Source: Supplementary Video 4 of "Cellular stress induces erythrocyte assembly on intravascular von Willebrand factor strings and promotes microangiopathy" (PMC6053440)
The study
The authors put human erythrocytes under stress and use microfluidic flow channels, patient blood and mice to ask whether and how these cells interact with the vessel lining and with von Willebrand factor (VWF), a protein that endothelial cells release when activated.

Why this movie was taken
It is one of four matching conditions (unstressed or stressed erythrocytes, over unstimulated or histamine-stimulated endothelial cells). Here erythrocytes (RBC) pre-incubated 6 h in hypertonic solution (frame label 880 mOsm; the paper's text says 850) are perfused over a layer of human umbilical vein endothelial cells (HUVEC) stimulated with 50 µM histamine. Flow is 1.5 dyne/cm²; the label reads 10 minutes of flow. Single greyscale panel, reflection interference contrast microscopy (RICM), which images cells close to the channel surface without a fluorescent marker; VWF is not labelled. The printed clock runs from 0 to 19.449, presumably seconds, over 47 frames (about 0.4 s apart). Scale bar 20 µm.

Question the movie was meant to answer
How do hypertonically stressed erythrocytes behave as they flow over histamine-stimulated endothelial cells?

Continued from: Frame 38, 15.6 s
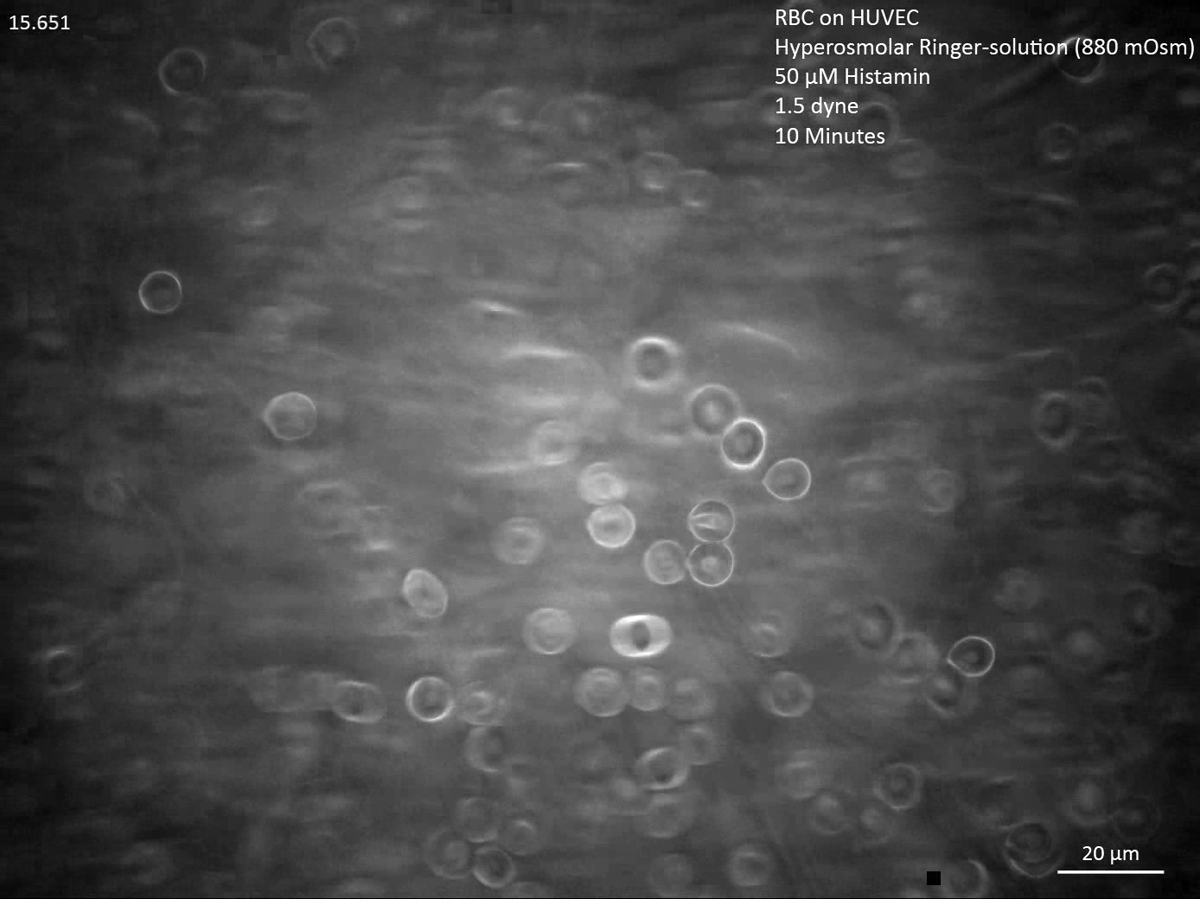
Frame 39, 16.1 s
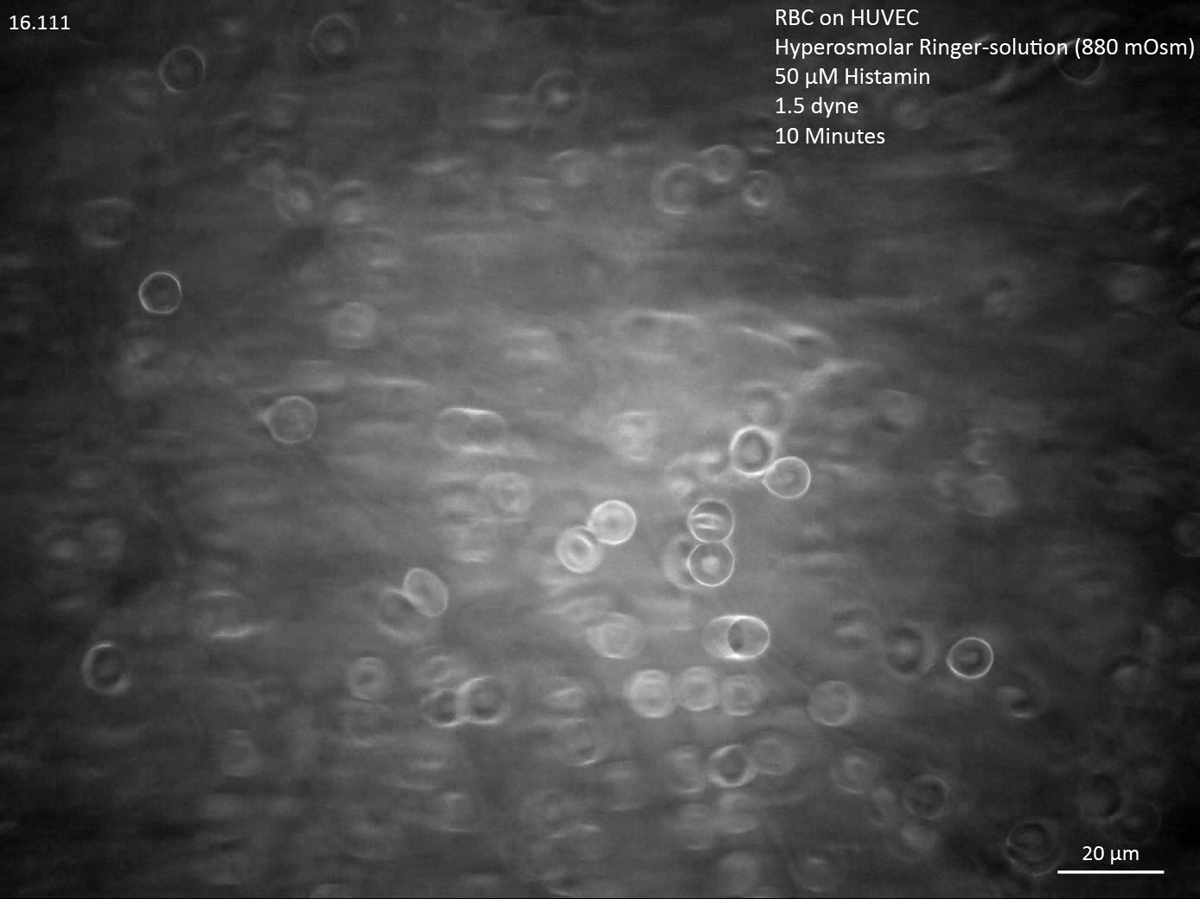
The endothelium keeps its thin-rimmed captive downstream of the pair, but that erythrocyte recoils from its drawn-out shape. It is nearly round again, having moved less than 0.5 µm. The point I took as showing how it is held lasted only one frame, so it was probably a brief pull, perhaps from a nearby passing cell, and its membrane sprang back elastically while the anchor held. The tapered upstream cell, by contrast, keeps its upstream point, as expected of drag borne steadily by one small attachment.

A thick-rimmed cell advances only about 2 µm and comes to rest against the drawn-out cell's tip, while its neighbour moves about 9 µm. Another stall at this spot again favours obstruction, though a sticky patch is not excluded. At the pair's lower cell, the follower creeps about 4 µm and begins to overlap it. New arrivals also touch the oval and single held cells without dislodging them, and no new arrest is evident.

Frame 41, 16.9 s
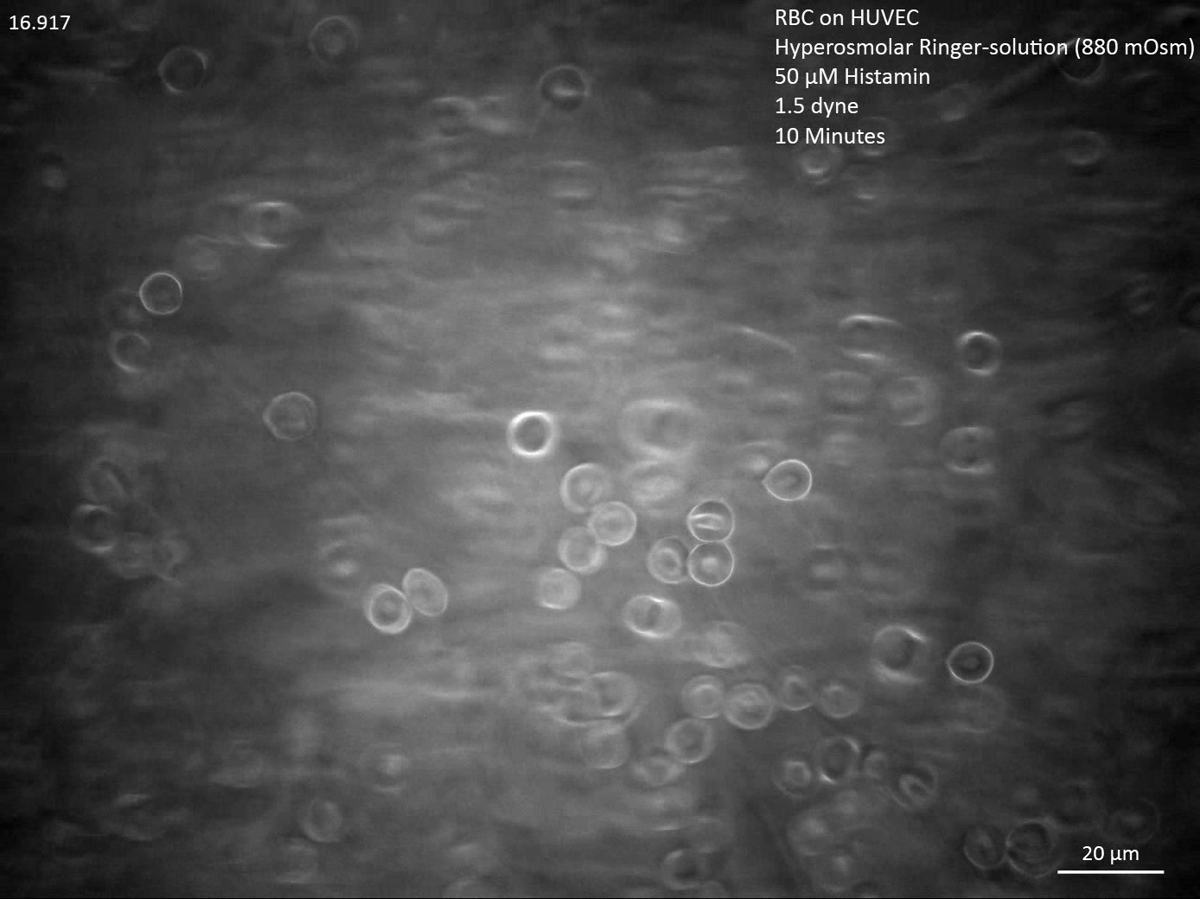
The endothelium's captives outlast another turnover of neighbours, and the drawn-out cell shows its anchor again. The thick-rimmed erythrocyte that stalled at its tip was gone within about 0.35 s, and the round-looking captive regained its upstream point without leaving its place. As at the pair's lower cell, the obstructing neighbour had probably shielded it from drag or hidden the point.

The follower overlapping the pair's lower cell also left within one frame. Another cell then slid off the single held cell, advanced about 7 and 10 µm in two steps, and took its place, so the same obstacles are used in sequence without lasting red cell-red cell binding. New arrivals flank the single and oval cells; the oval cell, unlike in its earlier collision, does not pivot.

The thin-rimmed captive swings about 1 µm across the flow, possibly with a slight point, consistent with a flexible anchor. Far to one side, a faint cell becomes crisper while staying within about 1 µm, perhaps settling closer; whether it is newly arrested is unclear.

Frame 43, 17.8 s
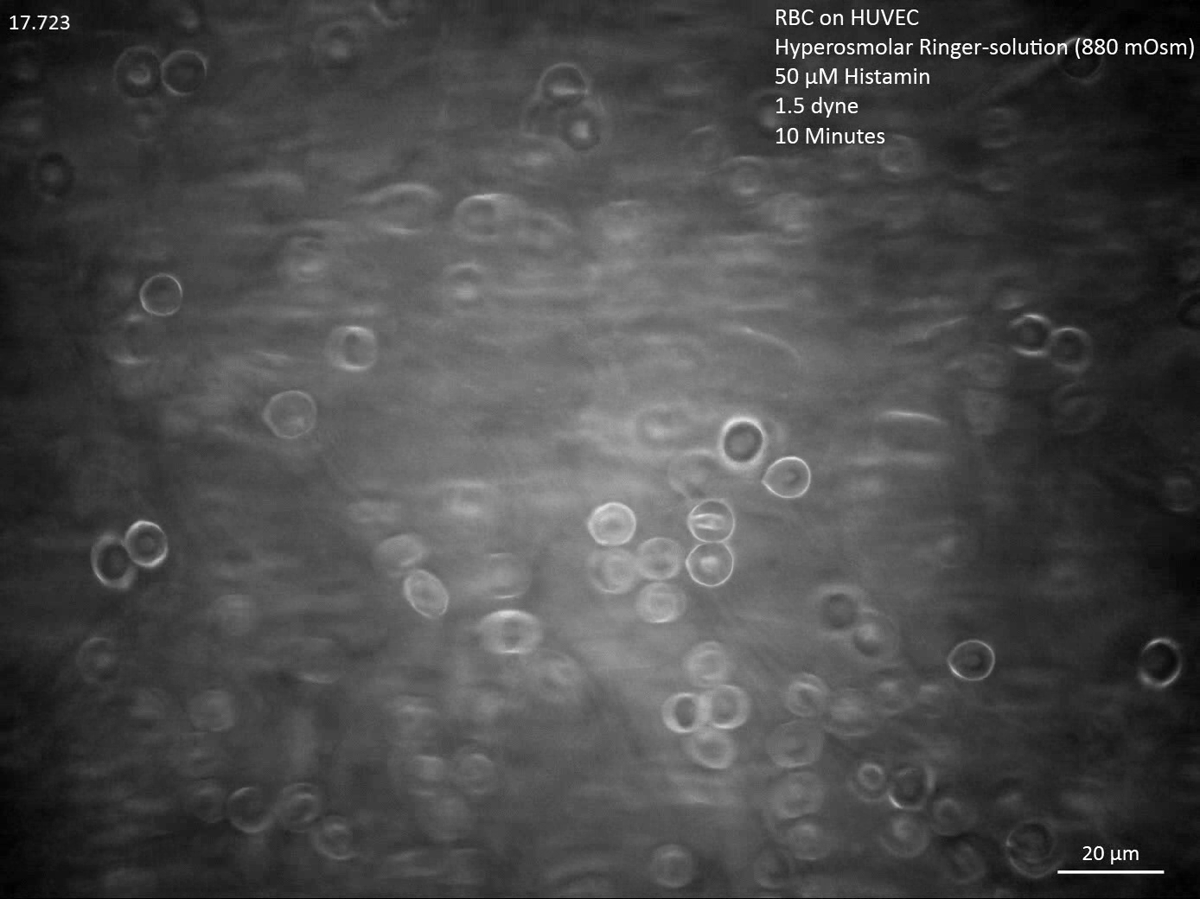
The endothelium loses one old captive and confirms a recent one. At the downstream margin a faint, upstream-pointed erythrocyte that had kept its place since the start shifts about 1.5 µm by 17.4 s and is gone by 17.7 s, so even an attachment lasting over 17 s can end. The slip before release again suggests an anchor that yields before failing. The faint cell that had become crisp at 16.5 s has now stayed within about 0.5 µm for more than a second, with no held cell obstructing it, so it is probably arrested.

The oval, thin-rimmed and far-upstream captives have held for roughly 8, 6 and 5 s. The oval cell's latest collider, if matched correctly, slips around its flank by about 8 µm, then advances about 16 µm once clear. The next arrival creeps only about 3 µm against it, while the oval cell shifts by no more than about 1 µm. Beside the pair's lower cell and the single held cell, upstream points reappear after close neighbours leave, again consistent with localised anchors. A thick-rimmed cell reaches the drawn-out cell's upstream flank without dislodging it.

Far upstream, another crisp erythrocyte slows to about 2 µm per frame although a cell behind crowds it. A first bond could explain this, but arrest is not yet shown.

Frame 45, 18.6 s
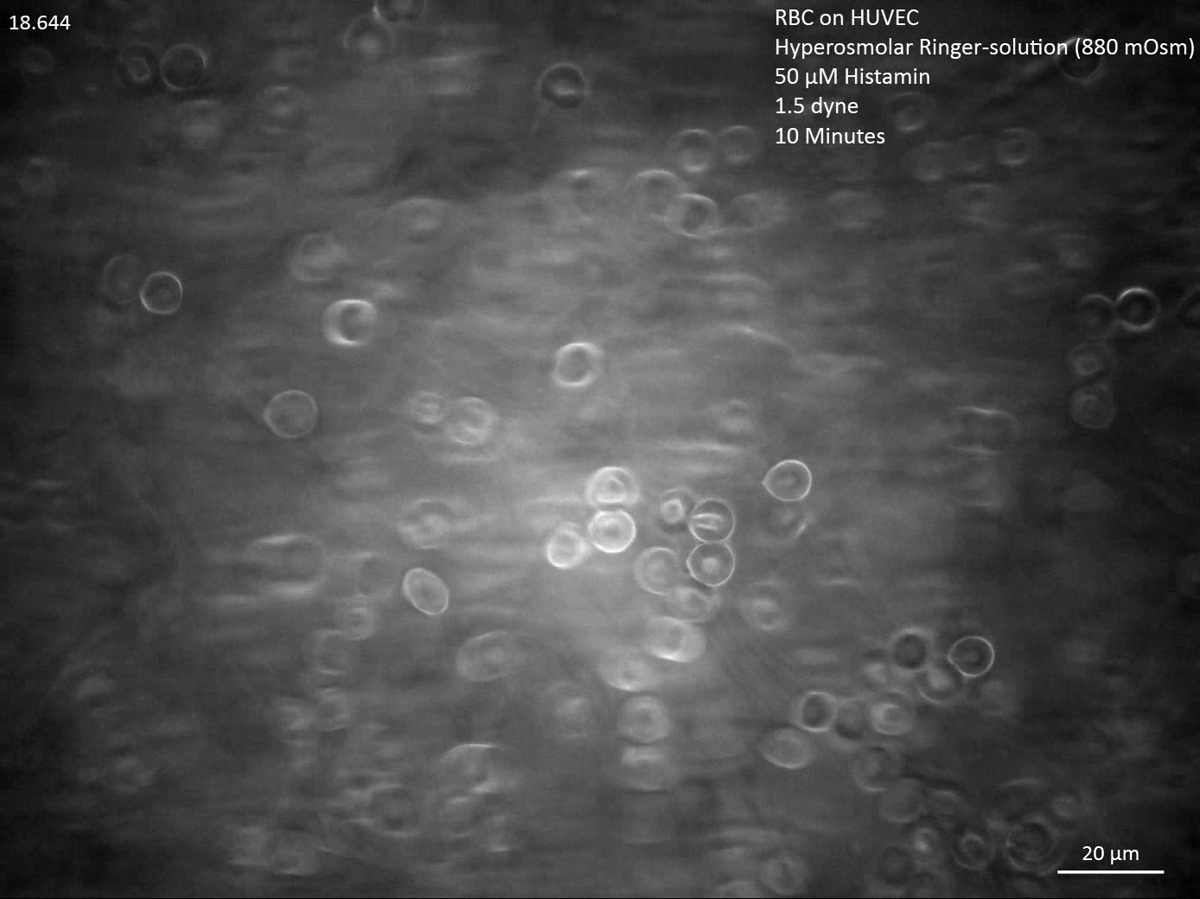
The endothelium does not keep the erythrocyte that slowed far upstream. That cell crept another 1-2 µm as its crowding neighbour swung alongside, and within the next 0.46 s both had gone. The slowdown was therefore at most a transient contact, and not every braking cell becomes a captive. The far-upstream captive not far from it has now held for about 6 s.

The captive that had taken the vacated spot at the side margin, held for about 4 s, slides about 6 µm downstream and stops beside a cell just arrived at the field's edge. It has let go of its first anchor; whether it has re-bonded or is only blocked by its neighbour cannot be told.

The thin-rimmed captive again draws out to an upstream point, shifting about 1 µm across the flow as two neighbours close in. Because the point has returned at the same place after a recoil, a localised, elastic attachment is more convincing than one chance nudge, though neighbours may still trigger the pull.

Two erythrocytes now flank the single held cell, which yields about 1 µm away from the one at its side while its point fades, as expected of a flexible, shielded anchor. The thick-rimmed cell beside the drawn-out cell left within one frame. The pair, drawn-out, tapered and oval cells hold.

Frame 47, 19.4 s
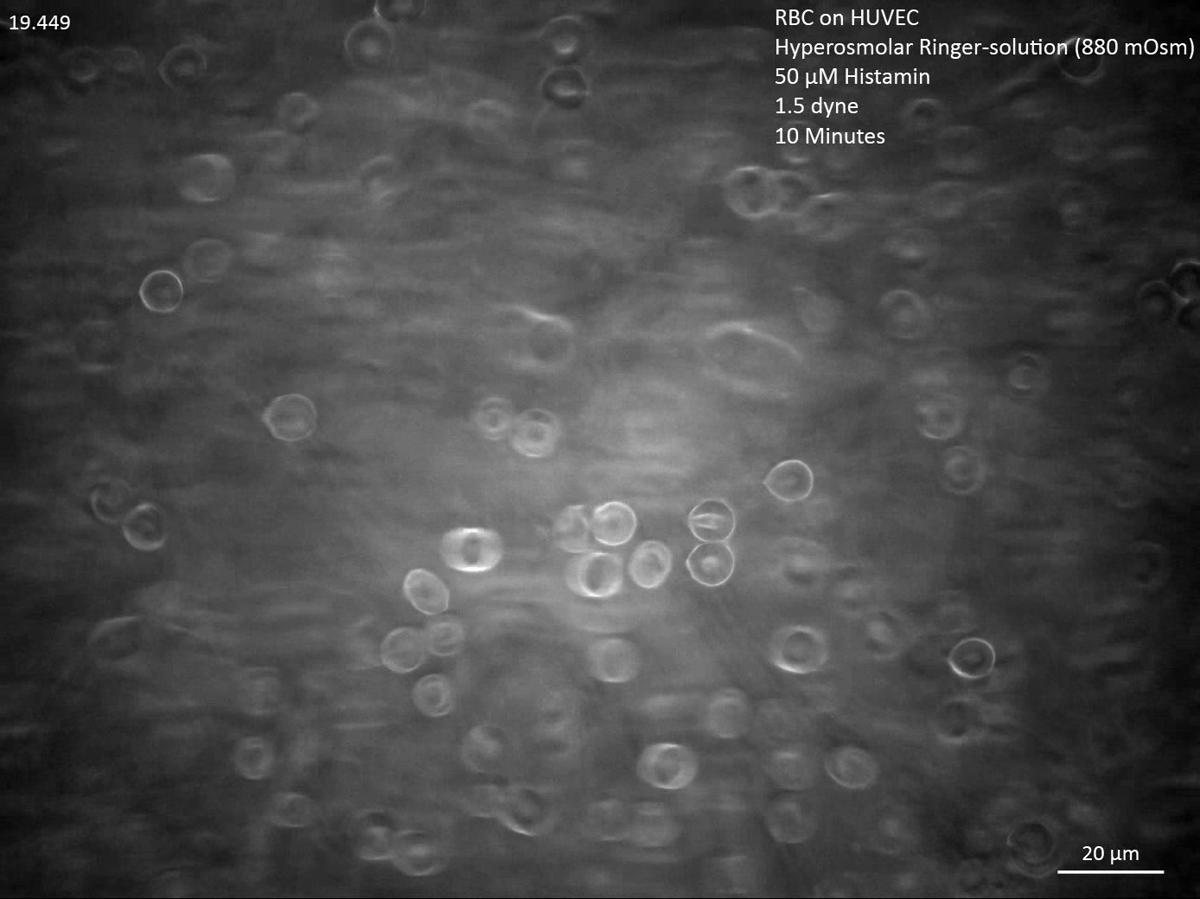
The endothelium ends the movie holding most of its captives, and the single held cell shows how elastic that hold is. Once the erythrocyte pressing on its flank is swept off, the held cell springs back about 1.5 µm across the flow, although another cell still touches it. That other cell then slides away, advancing about 5 µm and then 11 µm, while two new arrivals crowd in. The thin-rimmed captive becomes rounder again as its neighbours leave, so they probably do trigger its pull. The pair's lower cell instead regains its point once uncovered.

A thick-rimmed cell skirts the oval cell without shifting it. The pair and drawn-out cell have held for over 19 s, and the oval, thin-rimmed and far-upstream captives for about 10, 7.5 and 7 s. The cell that arrived near 16.1 s has stayed for about 3 s. The one that slid along the side margin keeps its new place beside its neighbour.

Stressed erythrocytes here thus show scattered, apparently tethered adhesion amid mostly passing cells, with captures exceeding the few releases seen. VWF remains a plausible but unproven anchor, and separating the roles of stress and histamine requires the matching conditions.

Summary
Hypertonically stressed erythrocytes move over histamine-stimulated HUVEC in two states: most travel near the wall at roughly 20-40 µm/s, while a minority are held. The touching pair, the drawn-out cell and the single held cell keep their places from 0 to 19.4 s, with only micrometre-scale yielding. The tapered cell also stays but slips about 5 µm downstream in total, partly around 5 s and 11.8 s, as if its anchor stretched or re-formed.

Holding is not permanent. The bar-marked cell slips under collision at 5.1 s and is released by 5.5 s; a side-margin captive held about 4 s is gone by 10.6 s; and a faint downstream cell held over 17 s is lost by 17.7 s. Captures outnumber these losses. At least eight cells are caught, including the oval cell (9.7 s), the thin-rimmed cell (11.8 s) and the far-upstream cell (12.7 s), and seven remain at the end, one after sliding about 6 µm. Other braking cells escape, including those near 1.3 and 17.8 s.

Passing cells mostly stall against captives, then slide away, favouring obstruction over red cell-red cell bonding; one overlapping pair at the downstream margin, lasting over 16 s, is an exception. Upstream points and reversible pivots suggest small, flexible anchors. Histamine-released VWF could supply them, but it is not visible here.

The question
Stressed erythrocytes mostly pass, but a minority adhere for seconds to at least 19 s under flow, often apparently by one small upstream attachment. As a description of behaviour in this field, the answer is clear. Comparing 0.0 with 19.4 s shows the core captives in place; 5.1-5.5 s shows crowding that one captive resists and another does not; 12.3-13.5 s shows new arrest and the oval cell's pivot; 15.6 s shows the thin-rimmed cell drawn to an upstream point.

The cause is answered only partly. In the matching clip of stressed cells without histamine, many cells pass near the wall but I found no comparable lasting arrests, only one irregular fixed object, which favours a role for activated endothelium. A few cell-sized pointed rings also stay put in the clip labelled unstressed with histamine, so one clip per condition cannot settle the role of stress. In other work, calcium-loaded erythrocytes adhered strongly to histamine-stimulated endothelium, and VWF knockdown or cleavage by ADAMTS13 reduced this adhesion [PMC5332109]. This makes VWF likely here but does not identify it.

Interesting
1. The thin-rimmed cell draws out, recoils and draws out again at 15.6-18.6 s, without leaving. Its anchor may be an elastic VWF string or a pulled membrane tether. Recoil is fairly certain, its source is not. Label VWF and membrane together, vary shear, and cleave VWF with ADAMTS13.

2. The pair's upper cell keeps its bar-like interior pattern in the same orientation for 19 s, whereas the bar-marked cell's pattern changed as it slipped free. A fixed pattern may mean attachment at several sites, or a cell too stiff after dehydration for its membrane to circulate. The observations are clear, the explanation is a guess. Track membrane-bound beads and measure deformability.

3. At least eight captures against three losses raise the number held from about eight to twelve in 19 s. That rate cannot have run for the labelled 10 minutes, or the field would be crowded with captives, so this may be a busy interval or losses may usually balance gains. A side-margin spot caught a second cell within about 3 s of losing its first, hinting at a sticky patch. My confidence is low, because the numbers are small and the earlier history is unseen. Longer recordings of many fields would give capture rates and lifetimes.

